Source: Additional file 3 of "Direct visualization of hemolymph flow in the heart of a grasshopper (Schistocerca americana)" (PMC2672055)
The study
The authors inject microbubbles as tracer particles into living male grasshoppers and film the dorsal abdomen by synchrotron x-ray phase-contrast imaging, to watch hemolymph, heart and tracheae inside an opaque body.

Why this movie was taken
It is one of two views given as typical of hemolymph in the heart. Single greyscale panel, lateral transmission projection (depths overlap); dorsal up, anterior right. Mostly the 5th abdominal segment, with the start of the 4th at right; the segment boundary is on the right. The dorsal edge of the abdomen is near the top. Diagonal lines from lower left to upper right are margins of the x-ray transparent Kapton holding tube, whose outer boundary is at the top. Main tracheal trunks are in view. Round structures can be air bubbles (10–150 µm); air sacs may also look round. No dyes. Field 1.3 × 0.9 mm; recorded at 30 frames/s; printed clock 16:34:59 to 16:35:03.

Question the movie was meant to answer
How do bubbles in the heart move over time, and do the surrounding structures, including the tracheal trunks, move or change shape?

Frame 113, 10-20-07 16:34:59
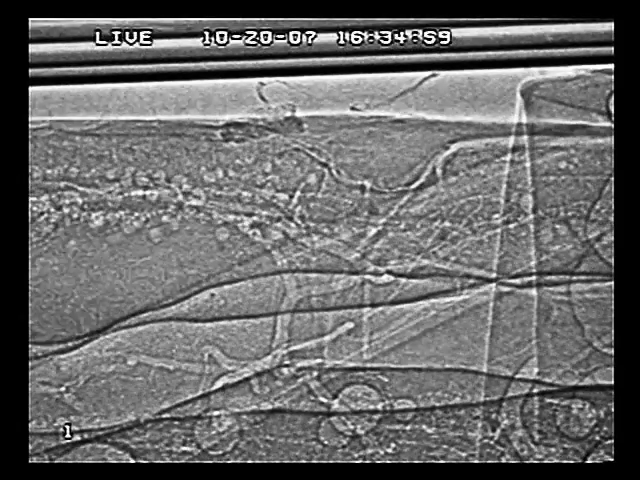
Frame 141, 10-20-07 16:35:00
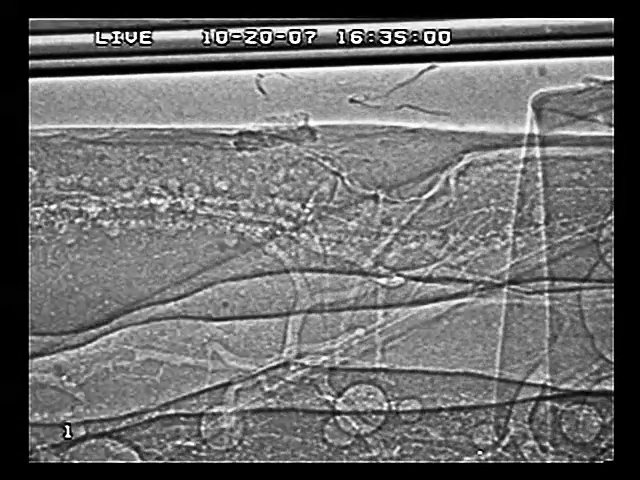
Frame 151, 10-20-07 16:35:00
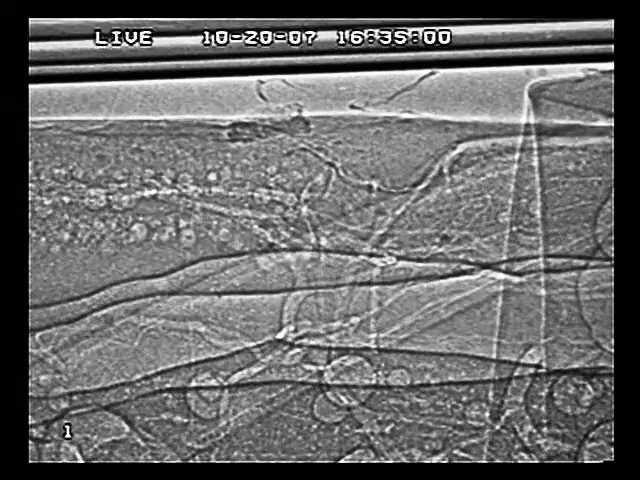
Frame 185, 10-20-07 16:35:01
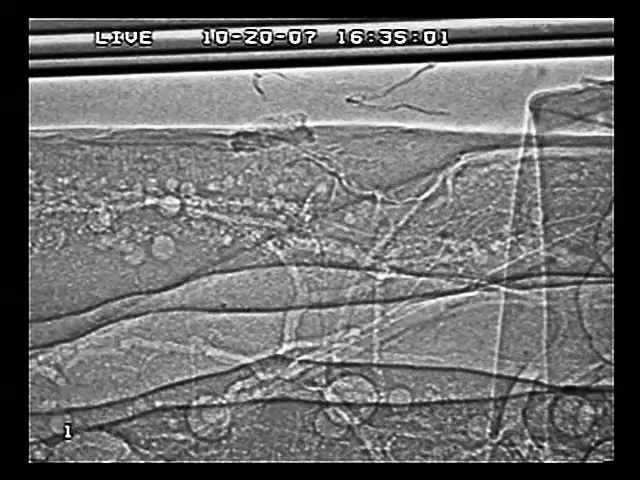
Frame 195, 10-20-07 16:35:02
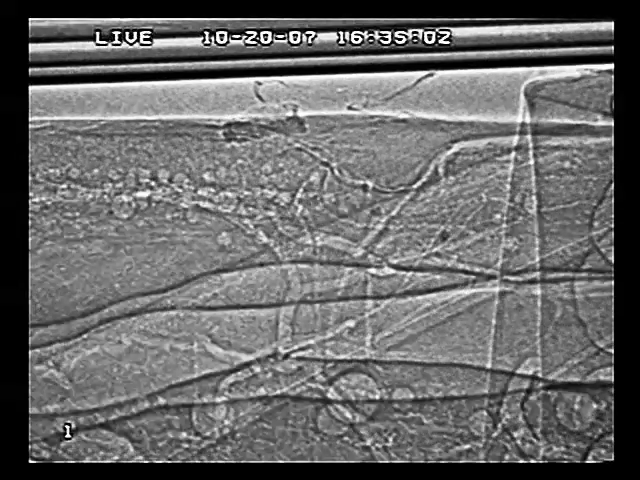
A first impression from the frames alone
A whole bubble train appears along the segment almost at once, perhaps because fast flow stops. Seen: around frame 157 the ventral row is patchy near the boundary. By frame 166 crisp bubbles line it across the segment and into the fourth, nearly stationary at first, and later they accelerate headward. Inference: supply from behind at the tracked 0.2-0.6 mm/s could not fill this length in about a fifth of a second. The bubbles may already have been there, smeared by fast flow, and become visible when flow stopped. Apparent filling would then be deceleration, and real peak speed would exceed the tracked speed. Near-simultaneous lateral entry through ostia, or bubbles shifting into a visible line, are alternatives.

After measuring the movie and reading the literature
Heart bubbles seem to appear when flow slows
In one grasshopper heart a long train of bubbles seems to pop into view along a segment within about six video frames, and at least in its rear part the bubbles were probably already there, smeared out of sight by fast flow until it slowed, which fits the motion-blur limit the authors themselves state.

What could not be tested comes first: bubble speed and direction just before the train appears could not be tracked, so the slowing itself is inferred there. This is one event in one movie.

A grasshopper's heart pushes hemolymph headward in pulses, with bubbles as tracers. The first reader saw a train occupy a segment too quickly to have travelled there at the tracked speed, and suggested that it had been present but smeared. The speed argument holds. The file's slow replay let me rebuild 117-238 at 30 frames/s. All 12 of 12 scorable tiles, over 1.1 mm, gain their bubbles at 151-156, which a front at 0.2-0.6 mm/s could not do. Onset is not strictly simultaneous: the rear leads by one or two frames, although the front-most tile is early.

Prior presence is supported for the rear part. At 148, 150 and 152 the lumen shows streaks; at 149 and 151 it is full of round bubbles. Of 114 frames, 5 pass as posterior flashes (149, 151, 174, 185, 223) against 0 in two control bands. At 185 the bubbles are missing in both neighbouring frames while stationary bubbles stay sharp. As the train settles, steps fall from 2-5 to 0-1 pixels per frame.

Prior presence is not shown for the front part. No anterior flash passes before onset, and tracheae obscure streaks. Fast supply at about 10 mm/s, then a stop, could have brought those bubbles. A numerical streak measure was inconsistent. The later headward acceleration is not borne out: bubbles creep headward at 164-169, then matching leans tailward with modest scores.

In other movies, S2 shows crisp and smeared bubbles by eye; S5, slower, shows no flashes; S4 was inconclusive and S6 untested.

The source paper already supplies the cause and limit: 16 ms exposure, tracking to 9.5 mm/s, faster bubbles lost to blur, and intermittent backflow in this movie. Fig 2 plots forward, backward and zero flow in another segment. Figures 1, 2, 3 and 5 were viewed; 4, on other movies, was not. Rat x-ray velocimetry reports the same smearing limit, and mosquito heart flow above 8 mm/s is cited.

So true peak speed very probably exceeds the slow tracked speed, as the authors say. New is only a worked caution for reading this movie. A joint halt of both parts is suggested by 2 of 5 flashes and remains untested.

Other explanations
1. Slow front from behind at 0.2-0.6 mm/s: 3-9 px/frame cannot cover 480 px in about 5 frames. Under 3%.
2. Fast supply from behind, about 10 mm/s, then a stop. For: the 2-3 frame rear-to-front lag over about 400 px would fit about 9-15 mm/s, and no anterior flash precedes onset. Against: posterior bubbles were visible at 149 and 151 already; the front-most tile is early. It also requires fast flow that stops. About 25% as the source of the anterior bubbles, about 7% for the posterior.
3. Near-simultaneous entry through ostia. Against: ostia are local, and bubbles appear along the row and vanish one frame later. About 3%.
4. Vertical shift into line. For: the cloud is broad at 149 and a row by 154. Against: projection shows all depths, so bubbles should be sharp elsewhere at 148. About 3% as main cause.
5. Compression, splice, shutter. Against: odd frames agree between encodings at r about 0.98 at full brightness; flashes fall on odd and even frames; controls do not flash. Both encodings share one capture, and the noise printout was truncated, with small block marks at 151. About 3%.

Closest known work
Nearest, opened: PMC2672055, the source. Same movie, blur limit and backflow stated. Left as new: only a worked example in this movie of blur making a train seem to fill, and the flash counts.
PMC4726095 (opened at passages): x-ray PIV in rat with CO2 microbubbles; smearing sets a maximum measurable velocity; earlier work measured speed from streaks. Same imaging principle, different animal, no stop-reveals-train appearance in the passages read.
PMC2944847 (opened at passages): cites mosquito heart flow above 8 mm/s, so fast heart flow is ordinary.
PMC10036482 and PMC4351547: abstracts only.

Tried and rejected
Large-window matching locked onto static tracheae. The first even-frame mapping slipped near the start and after about 186 and was rebuilt; a check parity statistics were not used. Gradient ratio and horizontal correlation were not specific enough to measure blur. Displacements at 149-152 gave no reliable peak. Frames 136 and 233 look like weaker flashes but did not pass 3.5 MAD. A coarser tile detector kept only 149, 174 and 223 in the main movie. S4 hits could not be assigned. Conservation of smeared brightness was not tested because the image looks edge-enhanced. My earlier statement that onset had no rear-to-front order was too strong and is corrected.

